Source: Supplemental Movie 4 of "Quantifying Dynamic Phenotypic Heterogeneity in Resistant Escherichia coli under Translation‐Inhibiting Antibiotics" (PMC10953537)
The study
The authors grow a resistant E. coli K-12 strain in chloramphenicol (Cm), an antibiotic that blocks translation at the ribosome, and follow growth, gene expression and cell size in single cells by time-lapse microscopy. The strain carries a cspC-YFP fusion and a chloramphenicol acetyltransferase (CAT) gene, whose product inactivates Cm.

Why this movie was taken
It is the fluorescence-field recording of cells in 0.9 mM Cm, just below the 1.0 mM minimum inhibitory concentration; a bright-field movie accompanies it. Yellow is YFP signal, reporting cspC expression. Single panel. Cells are held on an agarose pad in a flow chamber at 37 °C, with M9 medium containing Cm pumped through, and viewed with a 100x oil objective. In the study, images were taken every 12 min for 30 to 35 h; this file has 33 frames, and their spacing is not stated. No clock or scale bar is visible.

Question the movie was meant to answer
How do the growth, division and YFP signal of these cells behave over time in 0.9 mM Cm?

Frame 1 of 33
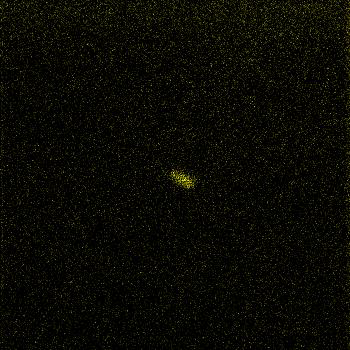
A single E. coli rod starts the movie with a modest pool of CspC-YFP, and its fate depends on a contest between chloramphenicol and the enzyme that destroys it. Chloramphenicol enters from the flowing medium and binds the 50S ribosomal subunit, stalling peptide-bond formation. CAT inactivates it by transferring an acetyl group from acetyl-CoA. Because CAT must itself be translated, the defence feeds back on itself: in other work on CAT-bearing E. coli, cells that keep translating clear drug and grow, while cells that fall behind can stall. At 0.9 mM, just under the MIC, that balance should be precarious. CspC is a cold-shock-family RNA-binding protein made even at 37 °C; its YFP fusion reports accumulated protein, so brightness reflects synthesis minus dilution by growth and any loss, not instantaneous transcription.

Here the signal fills one short rod without an obvious dark gap, consistent with a cytoplasmic protein in a cell that has not visibly divided. It stands only a little above the noise, so fine gradients or an early septum cannot be judged, and dimmer neighbours could be missed. One frame cannot show whether this cell is growing or arrested; elongation, division and changing YFP will tell.

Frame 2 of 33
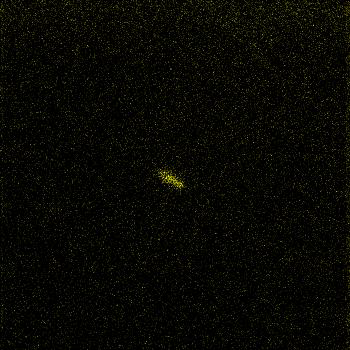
The cell has not divided, but it is already beginning to elongate. CspC-YFP fills one undivided rod that is a little longer and slimmer than before, a gain of less than a tenth that the noise in this channel would hide on its own. The paired bright-field recording of the same cell supports it, with the outline lengthening by about 15% over the same interval. New side wall is therefore being made from the start, which needs some working ribosomes despite chloramphenicol.

Total CspC-YFP is unchanged within the noise, so any new synthesis has not visibly outpaced dilution and loss. Stable YFP would also persist if its translation had nearly stopped, so the fluorescence alone does not show that CAT is winning.

The whole rod has shifted by nearly half its length while keeping the same orientation. This is drift of the pad or stage and not swimming, since in bright field a separate speck moves with the cell by the same amount.

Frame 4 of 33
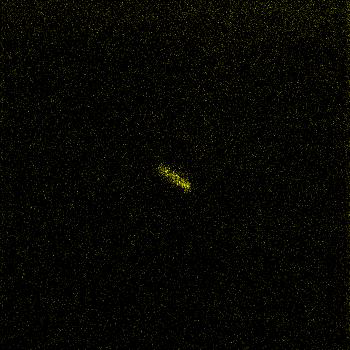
The cell keeps growing: it has lengthened by roughly a quarter to a third, stepwise through the interval, while keeping about the same width. In E. coli, this kind of elongation comes from new peptidoglycan inserted along the side wall by the MreB-guided machinery, and sustaining it requires continued protein synthesis. CspC-YFP fills the longer rod at a similar brightness, so the total pool has risen, by something under a fifth, and synthesis is roughly keeping up with dilution. Some ribosomes are therefore evidently still working in 0.9 mM chloramphenicol, probably because CAT holds the internal drug below a fully inhibitory level, although CAT itself is not seen here.

The elongation continues what began in the first interval, so there is no sign of a lag before growth. No persistent dark gap crosses the rod, so there is no sign yet of division. With the frame spacing unstated, the growth cannot be turned into a doubling time.

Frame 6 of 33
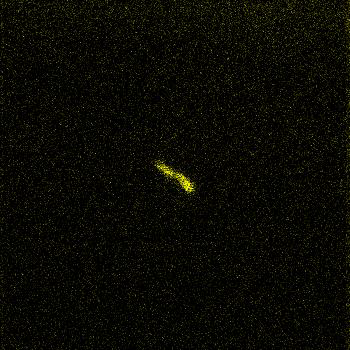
The cell keeps growing and is now dividing. The rod lengthens by roughly another fifth, then bends near its middle, where the CspC-YFP band narrows and dims to about two thirds of the level in its flanks, leaving two halves of similar length at an angle. In E. coli, an FtsZ ring at midcell directs septal wall synthesis, and new daughters often pivot at that junction as they push against the agarose. A single cell buckling under the pad could look similar here, but the paired bright-field recording shows a definite waist at the same place, so this is a division site. The signal is still continuous across the bend, so separation is not shown.

CspC-YFP becomes brighter while the cell enlarges, with the total rising by more than half, so synthesis is probably outpacing dilution. Part of the gain, especially in the last step, may be imaging, because the background rises and the cell's bright-field focus changes then. The increase still strengthens the case that translation remains active in chloramphenicol, while leaving open whether cspC is specifically induced. One half looks brighter and broader, which could reflect unequal protein content or a tilt out of focus.

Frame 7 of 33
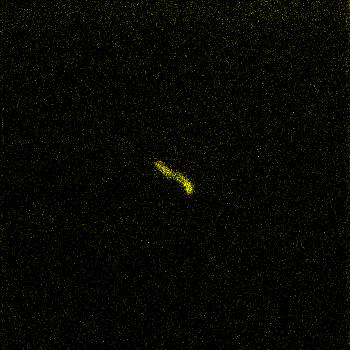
The cell is closing its division site, with its cytoplasm not yet visibly parted in this channel. CspC-YFP thins and dims a little more at midcell, in the same place as before, as expected if a septum is closing there. The signal still bridges the two halves, but in the paired bright-field recording only a thin neck joins two rounded ends that have begun to step out of line, so separation is at least close to complete.

The pair gains little end-to-end length, and the half that was brighter now curves along its own length. Bright field shows the same curve, so the curve is real; growth against agarose or surface adhesion probably bends that half in addition to the hinge at midcell.

CspC-YFP looks slightly dimmer overall, but the background falls too, so this is not evidence that synthesis has stopped. The halves now match somewhat better in brightness, making the earlier contrast more likely to be partly tilt or focus than unequal protein content alone.

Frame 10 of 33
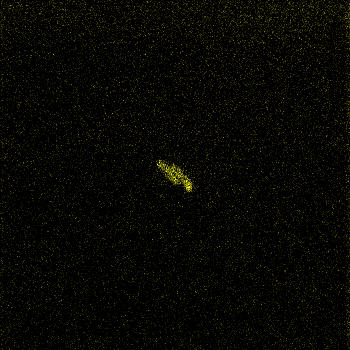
The cell has completed division, and the two daughters are growing past each other into a side-by-side pair. First their inner ends step out of line at the old midcell, then a notch appears as they overlap. By now the middle of the pair is nearly two rods wide, while each outer end remains one rod wide. End-to-end span stays flat or shrinks slightly because elongation goes into overlap; in the paired bright-field recording two separate rods are plain, and each has lengthened by about a tenth or a little more. On agar, nearly all E. coli sister pairs slide alongside one another after their first division, an arrangement traced to their interaction with the substrate [PMC2818839], and adhesion or friction at the outer poles probably does the same here.

The kink seen earlier was therefore the division site. In the CspC-YFP channel itself, the boundary between daughters is still unresolved.

CspC-YFP covers more area, but its total ends about where it began, so each cell has grown without a clear gain in reporter, and its concentration has probably slipped a little. Growth through a division suggests that translation is keeping ahead of chloramphenicol here, presumably with CAT's help.

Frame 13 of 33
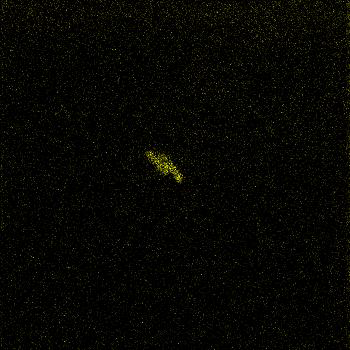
The two daughters are still growing, but more slowly than before division. Their end-to-end span is unchanged, because the new length goes into the overlap: in the paired bright-field recording, the lower daughter lengthens by about a tenth and the upper by about a twentieth over this interval. They now read more clearly as two staggered, roughly parallel rods, each with its inner end beside the other's flank. The lower daughter is the longer of the two.

If growth is winding down, chloramphenicol may be reaching more ribosomes than CAT can protect, but a pause after division or resistance from the pad would look similar. CspC-YFP first holds or rises slightly, then drops by about a quarter in the last step, just as the pair is suddenly displaced together. Cells cannot dilute or lose protein that fast with so little growth, so focus or illumination at the new position explains the drop better.

The lower daughter's outer end looks straighter here, probably for the same reason. The displacement keeps the pair's orientation and is stage or pad drift, not motility.

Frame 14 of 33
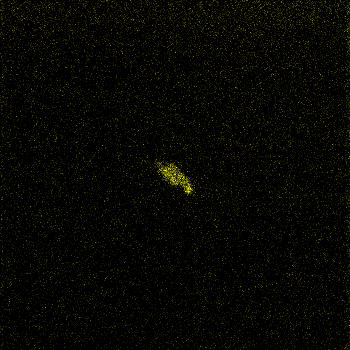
The daughters still lie together as an overlapping pair, with no new division and no gain in end-to-end span, so this interval does not show growth resuming. Their shared middle looks broader and more evenly filled with CspC-YFP, which on its own could mean length added into the overlap. The paired bright-field recording excludes that, since neither rod changes length measurably, so focus explains the broadening.

The lower daughter's outer end seems to angle away from the pair again, but in bright field it keeps the same curve throughout the interval, so the end has not bent. The opposite outer tip is fainter, more likely from slight tilt or defocus than from local protein loss, because a cytoplasmic protein should spread through the cell.

CspC-YFP rises by more than a quarter as the pair returns from its displaced position, regaining roughly its level before that shift. A jump of this size in one step, in cells that are not growing, is imaging and not new synthesis. The cells keep their reporter, but stable protein would persist even if chloramphenicol had slowed translation.

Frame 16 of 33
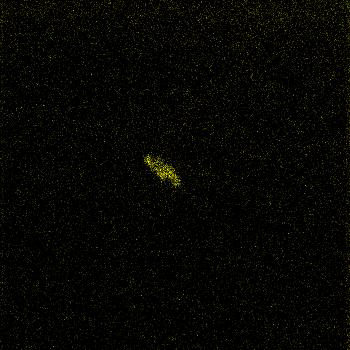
The two daughters show no growth or new division over this interval: end-to-end span is unchanged, and the broad shared middle persists as two staggered, overlapping rods. Each inner end makes a shoulder beside its sister's flank, as completed division requires. Lengthening hidden in the overlap can be set aside, since the paired bright-field recording shows both rods at constant length. With several intervals lacking elongation, a brief pause after division becomes a less comfortable explanation, and arrest under chloramphenicol is more probable.

The upper daughter's outer tip, faint before, regains CspC-YFP signal while the lower daughter's tip loses its earlier prominence, in the same step in which the pair shifts together. This supports tilt or focus as the cause of the faintness, since the protein should spread freely through each cytoplasm and neither cell need have gained or lost any.

Overall signal falls by about 15%, mostly with that shift, so it is not good evidence of protein loss. The sisters keep their CspC-YFP pool without net accumulation. With no growth there is no dilution, and a stable pool would need little new synthesis, so the signal cannot tell us how many ribosomes CAT is still protecting.

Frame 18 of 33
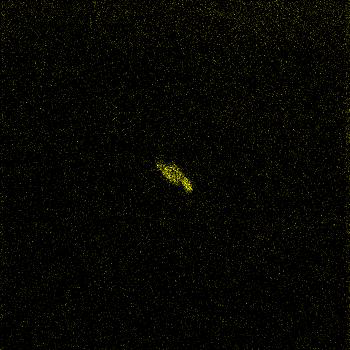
The sisters remain a staggered, side-by-side pair with no new division and no gain in end-to-end span, so growth has still not recovered. Their shared middle looks fuller by the end, which could suggest slow elongation into the overlap. In the paired bright-field recording, however, the overlap and the length of each rod stay the same, so the fuller middle is an effect of focus. An arrest that includes both cells, and not just a slowing, is the best description.

CspC-YFP brightens modestly after little initial change, most obviously in the lower daughter's outer end, while the upper daughter's tip fades. The pair shifts together in that same step, and the earlier contrast between the tips reverses, again pointing to tilt or focus and not to one sister losing protein. The overall signal only regains the level it had at this position before the previous shift, so it gives no support for new synthesis. Whether CAT still keeps some ribosomes free of chloramphenicol is not shown.

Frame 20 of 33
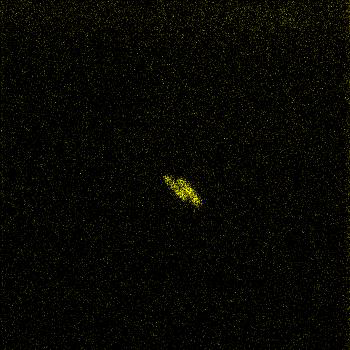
The sisters show no new division and no growth. They now resolve as two staggered rods, each with its inner end forming a distinct shoulder beside the other's flank, as expected of two separate cells. End-to-end span is flat at first and only marginally longer by the end, because the upper daughter's outer tip has become visible again; the paired bright-field recording shows both rods unchanged in length. The fuller middle seen before is better explained by blur over two adjacent cells than by added length.

CspC-YFP is little changed at first, then about a fifth brighter in the last step, with both sisters similar. That jump coincides with the pair's largest joint shift so far, with orientation kept. Arrested cells could add reporter without diluting it, so weak synthesis through CAT-spared ribosomes is conceivable, but a sudden gain tied to displacement is more likely focus or illumination. Only a rise that outlasts the shift would count as accumulation.

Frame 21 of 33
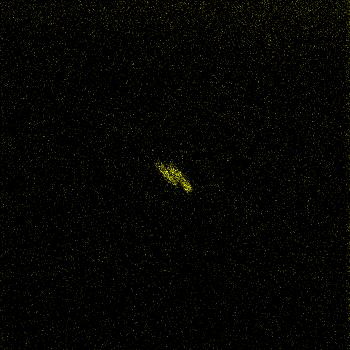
The sisters neither divide nor lengthen over this interval, so growth remains arrested. They keep the same staggered overlap, and their end-to-end span is unchanged within the noise.

CspC-YFP drops by about a quarter, mainly through the shared middle and toward the upper daughter's outer end, while the lower daughter's outer end stays bright. With no growth to dilute it, a real drop would require rapid protein loss in one step. A change in focus or illumination is more likely, because the pair shifts back in the same step and the background also falls. The previous brightening has therefore not outlasted the displacement that came with it, and how much translation CAT is sustaining against chloramphenicol remains open.

The lower daughter seems to narrow slightly where its sister's inner end stops beside it. That is the edge of the overlap and not a new septum: in the paired bright-field recording, this rod shows no waist there.

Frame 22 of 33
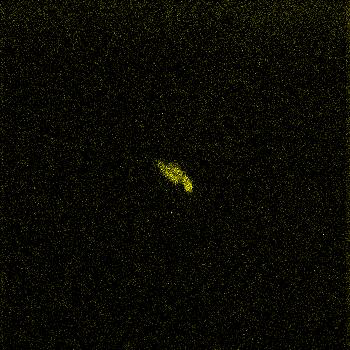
The sisters still neither divide nor lengthen. The lower daughter's outer end appears to bend more sharply away from the pair's axis, just beyond where its sister's inner end stops, as a rod pinned along its flank might do if its pole pushed against the agarose. The paired bright-field recording does not support that: the end keeps the same gentle curve and position it had before. The sharper bend is therefore an effect of how brightly this end shows here, not of renewed elongation.

The narrowing at that point persists and the notch is clearer. Bright field shows no waist in the lower rod, so this is where the upper daughter ends beside it and not a second septum.

CspC-YFP regains about a quarter in brightness, in the shared middle and especially in the curved end. Background nearly doubles at the same time, so this recovery supports focus or imaging variation behind the previous dip, not protein loss followed by a burst of synthesis. How much translation CAT is sustaining remains unresolved.

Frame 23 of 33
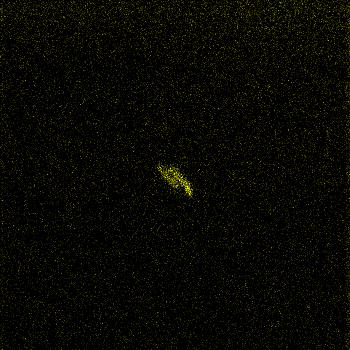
The sisters show no new division and no growth, since the pair's end-to-end span is the same within the noise. The lower daughter's outer end looks straighter and slimmer here, and the constriction where its sister's inner end stops is less distinct. A closing septum should deepen, because its wall is built inward and does not normally reopen, so the fading fits the edge of the overlap. The end has not actually moved: in the paired bright-field recording it keeps its curve, so its apparent bending and straightening comes from changing focus and noise and says nothing about growth.

CspC-YFP dims by about a fifth, mainly through the shared middle, while the lower daughter's outer end stays comparatively bright, much as in the earlier dip that reversed. Background falls too. Without growth to dilute the protein, focus or illumination explains this better than rapid loss. The sisters therefore retain their reporter in an arrested state, and how much translation CAT is sustaining remains unresolved.

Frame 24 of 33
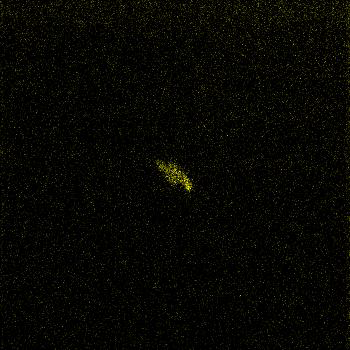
The sisters remain arrested, with no new division and an end-to-end span that is unchanged within the noise. The lower daughter's outer end looks broader and blunter, and the constriction beside its sister's inner end has almost gone in this channel. A septum that had begun to close should not fade over successive frames, and the paired bright-field recording still shows the two rods in exactly the same staggered arrangement. Only the sharpness with which the edge of their overlap is seen has changed.

CspC-YFP is similar overall and a little more evenly spread, with the upper daughter's outer tip filling in again. Both sisters therefore keep their reporter, which argues against lysis or a major leak of cytoplasm. Intact cells with little growth fit chloramphenicol's mainly growth-inhibiting action in E. coli, attributed to fewer working ribosomes [PMC5296603], but retained protein cannot distinguish weak translation, spared by CAT, from near-complete arrest.

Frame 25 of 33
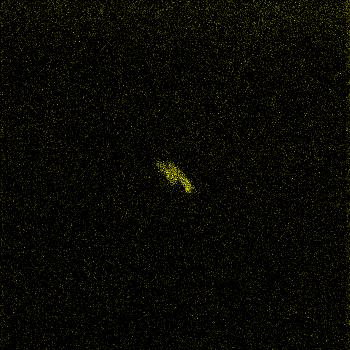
The sisters remain arrested, with no new division and an end-to-end span that is the same within the noise. A clear notch has reopened between the lower daughter's flank and its sister's rounded inner end, which is what two separate cells lying in staggered overlap should show. This notch fades and returns at the same place in CspC-YFP, but it is present throughout in the paired bright-field recording, so it is the edge of the overlap seen more or less sharply as focus varies. A closing septum should instead narrow steadily.

The lower daughter's outer end again looks curved and slim. Bright field shows it held in that gentle curve without moving, so the pole is not shifting against the agarose and there is no sign of resumed wall growth.

CspC-YFP is similar overall and fills both sisters. They have kept their cytoplasmic protein, but this still cannot show whether CAT is sparing enough ribosomes for new synthesis.

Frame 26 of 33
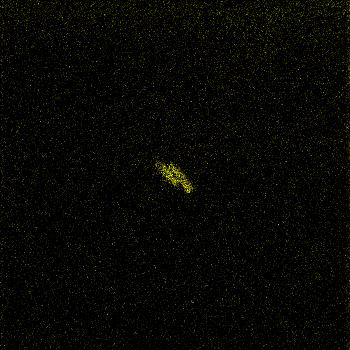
The sisters remain arrested: neither divides, and their end-to-end span is the same within the noise. The lower daughter's outer end looks closer to the pair's axis and the notch beside its sister's inner end looks shallower, so the two rods again appear nearly parallel. Neither has moved or grown: in the paired bright-field recording the outer end stays where it was, and the overlap is the same to within about 2%. The change is in how sharply this channel shows the edge of the overlap.

CspC-YFP is about a tenth brighter and more even through the shared middle, and the lower daughter's tip no longer stands out. This looks like a change in focus that evens the signal between the sisters, within the range of earlier swings that reversed, and is not good evidence for new synthesis. Both cells keep their protein, with no sign that CAT has freed enough ribosomes to restore growth.

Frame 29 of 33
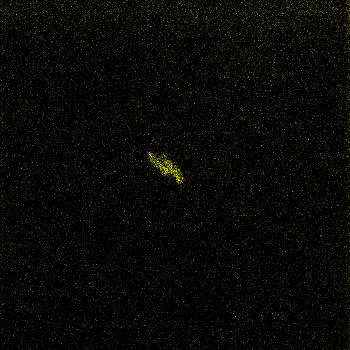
The sisters remain arrested: neither divides, and the distance between their outer poles is the same within the noise. The upper daughter's outer end, faint until the last step, now stands out as a slim, clear rod tip, while the lower daughter's outer end dims a little. The pair also shifts together in that same step with almost no turning, and earlier shifts in this direction brought the same exchange of contrast between the tips. Stage or pad movement with a change in focus or illumination therefore explains it, and the upper daughter need not have extended its pole or made new protein.

The shared middle looks slightly narrower and patchier, but both rods keep their lengths in the paired bright-field recording, so this is not a change in the cells. CspC-YFP is similar to slightly dimmer overall, and both cells still hold it, so neither appears to have lysed. If CAT is still sparing some ribosomes from chloramphenicol, the resulting synthesis is too little to produce growth or a lasting rise in the reporter.

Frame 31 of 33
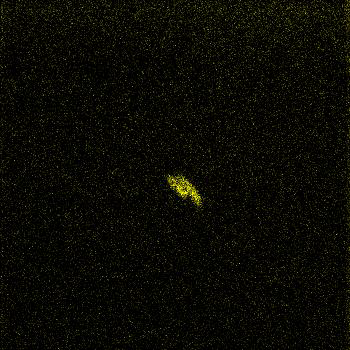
The sisters have neither divided again nor pushed their outer poles farther apart, so growth has not recovered. The lower daughter now reads as the longer rod: its inner end reaches close to the upper daughter's outer pole, and a clear notch marks where the upper daughter's inner end stops. This is not new wall. In the paired bright-field recording, which covers the first part of this interval, the lower daughter already has this length and position and has held them for many frames. The broadening here appears in one step, together with a large joint displacement of the pair, so this frame reveals an end that was previously dim.

CspC-YFP also brightens by about a third in both sisters in that step, after little change before it. Background rises as well, and the one earlier displacement in this direction brought the pair to the same brightness, a rise lost when the pair moved back. Compared at matching positions, the reporter has not accumulated, so the jump does not show that CAT is restoring translation.

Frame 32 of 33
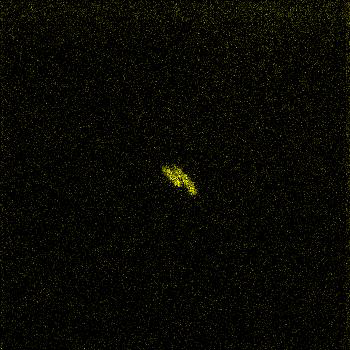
The sisters now separate visibly along part of their shared flank: a narrow dark gap runs inward from the notch, between the upper daughter's rounded inner end and the lower daughter's side. Because CspC-YFP fills the cytoplasm, this gap is the clearest sign in this channel that two cell envelopes lie between them, and it agrees with the paired bright-field recording, where two separate rods were already plain. The recurring notch is the edge of their overlap and not a second septum.

The lower daughter still reads as the longer rod, its inner end beside the upper daughter's outer pole, as it has been since soon after division. The outer poles are no farther apart, so nothing here indicates growth.

CspC-YFP keeps most of its recent brightness, though slightly dimmer as background also falls. The pair is still displaced a little from its usual place, so this does not establish new synthesis through CAT-protected ribosomes or recovery from chloramphenicol.

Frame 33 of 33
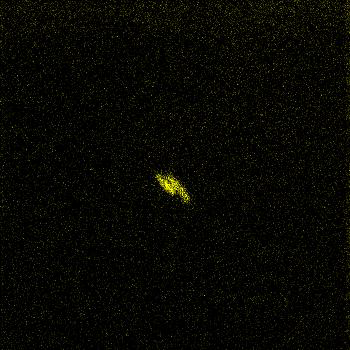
The movie ends with the two sisters intact but arrested: neither divides again, and their outer poles are no farther apart. The dark gap along their shared flank has mostly filled in, although the notch at the upper daughter's inner end remains. Cells that have separated do not fuse again, so blur across touching envelopes explains this.

CspC-YFP now looks more intense in the upper daughter's inner half and patchier in the lower daughter's outer end. A freely spreading protein should not concentrate this way, so tilt or focus is likelier than unequal synthesis, especially as the pair shifts together again. The brightness of the last few frames roughly holds, but each was taken with the pair displaced, and the same brightness appeared and vanished with a similar displacement earlier. It is therefore not evidence of accumulation, although weak synthesis through CAT-protected ribosomes cannot be excluded.

Over the whole movie, this cell grew and divided once in 0.9 mM chloramphenicol; its daughters grew a little more into their overlap, then stopped and kept their reporter.

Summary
Chloramphenicol stalls ribosomes while CAT, itself a ribosome product, inactivates the drug, so each cell's growth depends on keeping enough translation going to sustain its defence. This movie shows the outcome through growth and CspC-YFP, not CAT or drug directly. Times are frame numbers because the spacing is unstated. The paired bright-field recording (Movie 3) follows the same cell through frames 1-30 and settles points that noise obscures here.

One rod elongated from the first interval and had nearly doubled in length by frame 7, while total CspC-YFP also about doubled, so protein synthesis at least matched dilution. It formed a waist at midcell in frame 6 and separated around frames 7-8. Its two daughters slid past each other, each adding roughly a fifth or a quarter to its length by about frame 13. From then on neither daughter grew or divided. In CspC-YFP, bends, notches and brightness changes came and went, but in bright field the rods held the same lengths and curves, so these were focus, illumination and noise. Brightness changed when the pair was displaced: the late rise in frames 31-33 matches frame 20, also displaced, and that earlier rise vanished on return. Both cells kept their reporter to the end, and neither visibly lysed.

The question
In 0.9 mM chloramphenicol, this cell grew (frames 1-7) and divided once (frames 6-8). Its daughters grew a little more at a falling rate (to about frame 13), then stopped (frames 13-33, with the last three judged from fluorescence alone). CspC-YFP rose during early growth, most clearly in frames 4-6, then fluctuated around a level total with no sustained trend. The caption's word dormant fits the last two thirds of the movie, not the first.

One lineage cannot represent the population, and in Movies 1 and 2 another cell in the same 0.9 mM drug grew into a microcolony whose CspC-YFP brightened over 30 frames. The unstated spacing prevents a firm growth rate; if 33 frames span the whole 30-35 h, they are about an hour apart and the first doubling took very roughly six hours.

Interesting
First, growth before division gives way to arrest soon after it. CAT may have fallen behind the drug, or the drug may have reached full strength late; light damage is also possible. The growing colony in the same drug shows that these conditions need not stop growth, but it does not identify the cause here. I am confident of the arrest, but not of its cause. Tracking many lineages with a CAT reporter, a dye marking medium arrival and reduced illumination would separate these.

Second, both sisters stop at nearly the same time, each somewhat longer than the starting cell and the lower one longer than the upper. They may inherit similar CAT and ribosome pools, or simply share one environment. Confidence in inheritance is low with one pair. Comparing sisters with unrelated neighbours would test it.

Third, CspC-YFP persists without growth. This could be stable old protein, or weak continuing synthesis balanced by loss or bleaching. I am confident of retention, but unsure about synthesis. Bleaching the YFP and following its recovery, with and without fully inhibitory chloramphenicol, would distinguish them, allowing for delayed maturation of YFP already made.

